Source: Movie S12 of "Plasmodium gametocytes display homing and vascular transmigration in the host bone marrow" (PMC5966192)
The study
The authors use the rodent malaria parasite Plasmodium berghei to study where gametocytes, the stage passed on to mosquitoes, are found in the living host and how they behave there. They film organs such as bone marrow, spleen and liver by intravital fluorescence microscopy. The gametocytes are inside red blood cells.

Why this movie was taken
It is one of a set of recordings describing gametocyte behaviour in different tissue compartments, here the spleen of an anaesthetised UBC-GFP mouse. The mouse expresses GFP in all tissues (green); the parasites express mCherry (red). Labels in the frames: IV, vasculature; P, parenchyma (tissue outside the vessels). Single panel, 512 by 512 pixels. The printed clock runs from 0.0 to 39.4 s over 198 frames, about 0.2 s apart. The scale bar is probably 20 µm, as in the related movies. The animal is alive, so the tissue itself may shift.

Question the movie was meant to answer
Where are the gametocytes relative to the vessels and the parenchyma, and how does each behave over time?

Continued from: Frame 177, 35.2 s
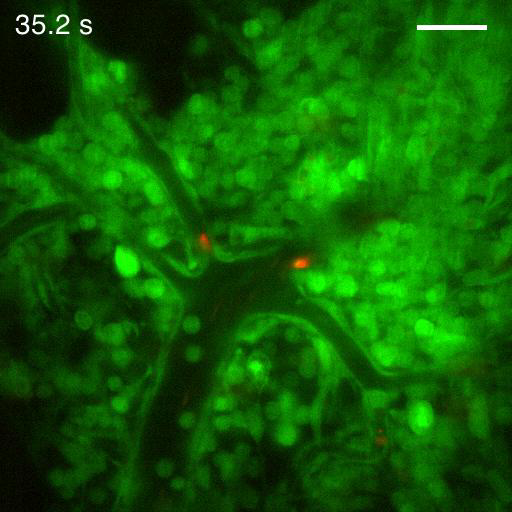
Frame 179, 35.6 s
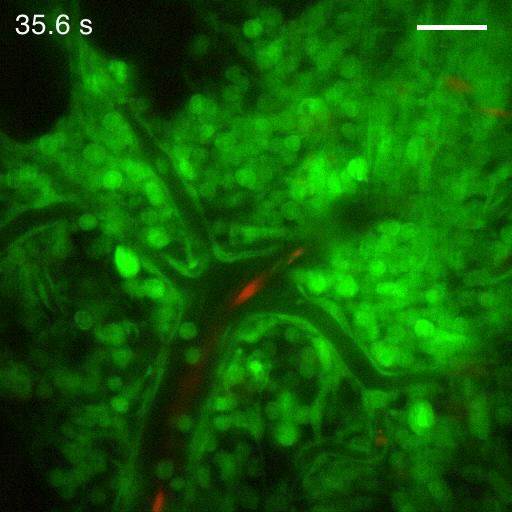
Flow replaces the infected red cells left undecided at 35.2 s, so neither shows adhesion. The compact cell in the upper-left tributary has gone. At the deeper tributary's mouth, a thinner, elongated infected cell lies slightly across the stream from the earlier one, so it is probably a new arrival. Ahead of it, an mCherry streak about 13 µm long (if the bar is 20 µm) crosses the confluence, diffuse signal fills mid-trunk and another streak is leaving the visible trunk: probably a train of cells at different depths.

The diffuse signal passes behind or in front of the leukocytes without carrying them off. The confluence leukocyte rolls about 2 µm and gains on the one ahead, which moves under 1 µm; the next moves about 1 µm and the most distal stay put.

Two infected cells reappear near the upper-right edge, supporting repeated small-vessel traffic. The paired vessel-bend specks persist. Mismatched cells in the disrupted 35.4 s frame leave its trunk streak unplaced.

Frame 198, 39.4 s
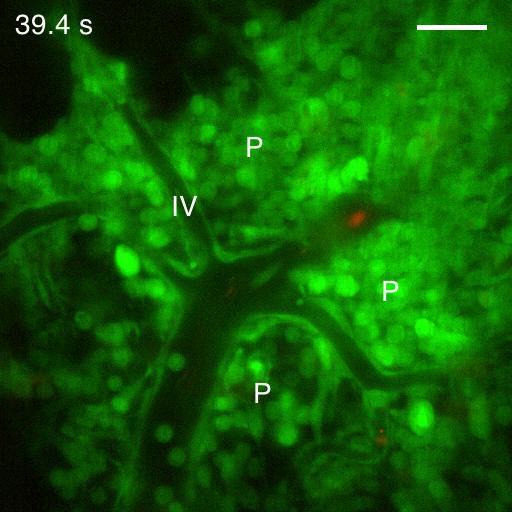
Infected red cells surge through this vein while wall-bound leukocytes slip one by one. Intense mCherry lies in the confluence in five successive frames, 36.0–36.8 s, then again at 37.6 s and from 38.6 s, with the lumen almost clear at 38.2 s. The longer streaks measure about 23–30 µm (if the bar is 20 µm). Their length and shape change at each look, suggesting successive cells or trains; holding of one cell for a few tenths of a second is possible, lasting adhesion is not.

The second leukocyte rolls at about 1.5 µm/s until 38.0 s, then at about 13 µm/s. A streak had ended within 5 µm of it at 37.6 s, but the cell barely moved for the next 0.4 s and the cell behind speeds up far less. This favours local bond release over a direct push or faster flow. The distal pair, earlier still, advance about 6 µm.

A compact infected cell deep in the shadowed tributary at 39.4 s is a new arrival; the movie ends before adhesion can be judged. Throughout, infected cells followed in flowing vessels pass through, while the vessel-bend specks and fixed parenchymal patches persist, showing no visible migration.

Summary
The spleen drains parasitised blood from several tributaries into one trunk vein; the steady creep of leukocytes from branches to trunk gives the direction. Infected red cells pass irregularly: mCherry streaks line the trunk at 0.0 s, the lumen nearly clears at 5.8 s, the largest mass crosses at 11.0 s, a file of probably five cells at 28.4 s, and intense streaks recur between 36.0 and 38.8 s. Most are replaced within 0.2–0.4 s. Compact cells in the side branches (21.0, 35.2 s) also leave, so the slower ones are not stably attached.

GFP-positive leukocytes in the same lumen move at about 1–3 µm/s with faster slips (if the bar is 20 µm), probably rolling on endothelium. One is held at the upper confluence, creeps about 4 µm between 16 and 29 s, then rolls faster; others suddenly reach about 9–13 µm/s after 30.2 and 38.0 s. Outside the main stream, faint parenchymal mCherry patches and a signal at a narrow vessel's bend stay in place throughout.

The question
The movie answers this partly. Clearly, the bright, well-defined parasites are intravascular and carried by flow, without lasting adhesion or self-driven movement (0.0, 19.2, 28.4, 33.4–33.6 s). Streak length does not give their speed, because line-by-line scanning probably stretches moving cells; disappearances suggest at least 100–200 µm/s. The compact cell in the deeper tributary at 39.4 s appears too late to judge.

Less clearly, a few mCherry signals in the parenchyma and at the vessel bend persist without visible migration (17.2, 24.0, 32.8, 39.4 s). They could be retained parasites, engulfed remains or autofluorescent pigment. Forty seconds is too short to exclude slow movement, and mCherry alone does not show here which parasites are gametocytes. Parts of several disrupted frames belong to other moments of the recording (the lower trunk at 6.0 s repeats 27.8 s, for example), so they were left out of the tracking.

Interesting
1. Leukocytes slip individually while infected cells pass at speed. The trunk holds one obvious rounded leukocyte at 0.0 s but several at 39.4 s. In mouse mesenteric veins, leukocytes rolled at about 60 µm/s at rest but about 7 µm/s after endotoxin (PMC3919751), so the slow rolling here fits an activated endothelium, from infection or surgery; the vascular bed differs and focus also shifts. Rolling is fairly likely; the cause is unknown. Blocking P-selectin and imaging uninfected, similarly operated mice would test it.

2. Fine mCherry-channel specks stay within one bright cell cluster for the whole movie but are absent from an equally bright neighbour, and the vessel-bend signal is a pair of specks. Phagocytes may hold parasite remains or pigment. Confidence is moderate to low. Macrophage labelling, spectral imaging and parasites without mCherry would separate these.

3. Infected cells seem to arrive in trains and gaps, sometimes from three tributaries within 0.4 s (35.0–35.2 s). Yet frames with and without bright mCherry in the trunk alternate no differently from chance; bursts averaging half a second or more would have been detected. Sparse cells arriving at random may therefore explain most gaps, although files within one frame (28.4 s) could still reflect upstream channels releasing cells together. Labelling uninfected red cells and plasma, and imaging faster, would distinguish pulsed flow from uneven parasite release.

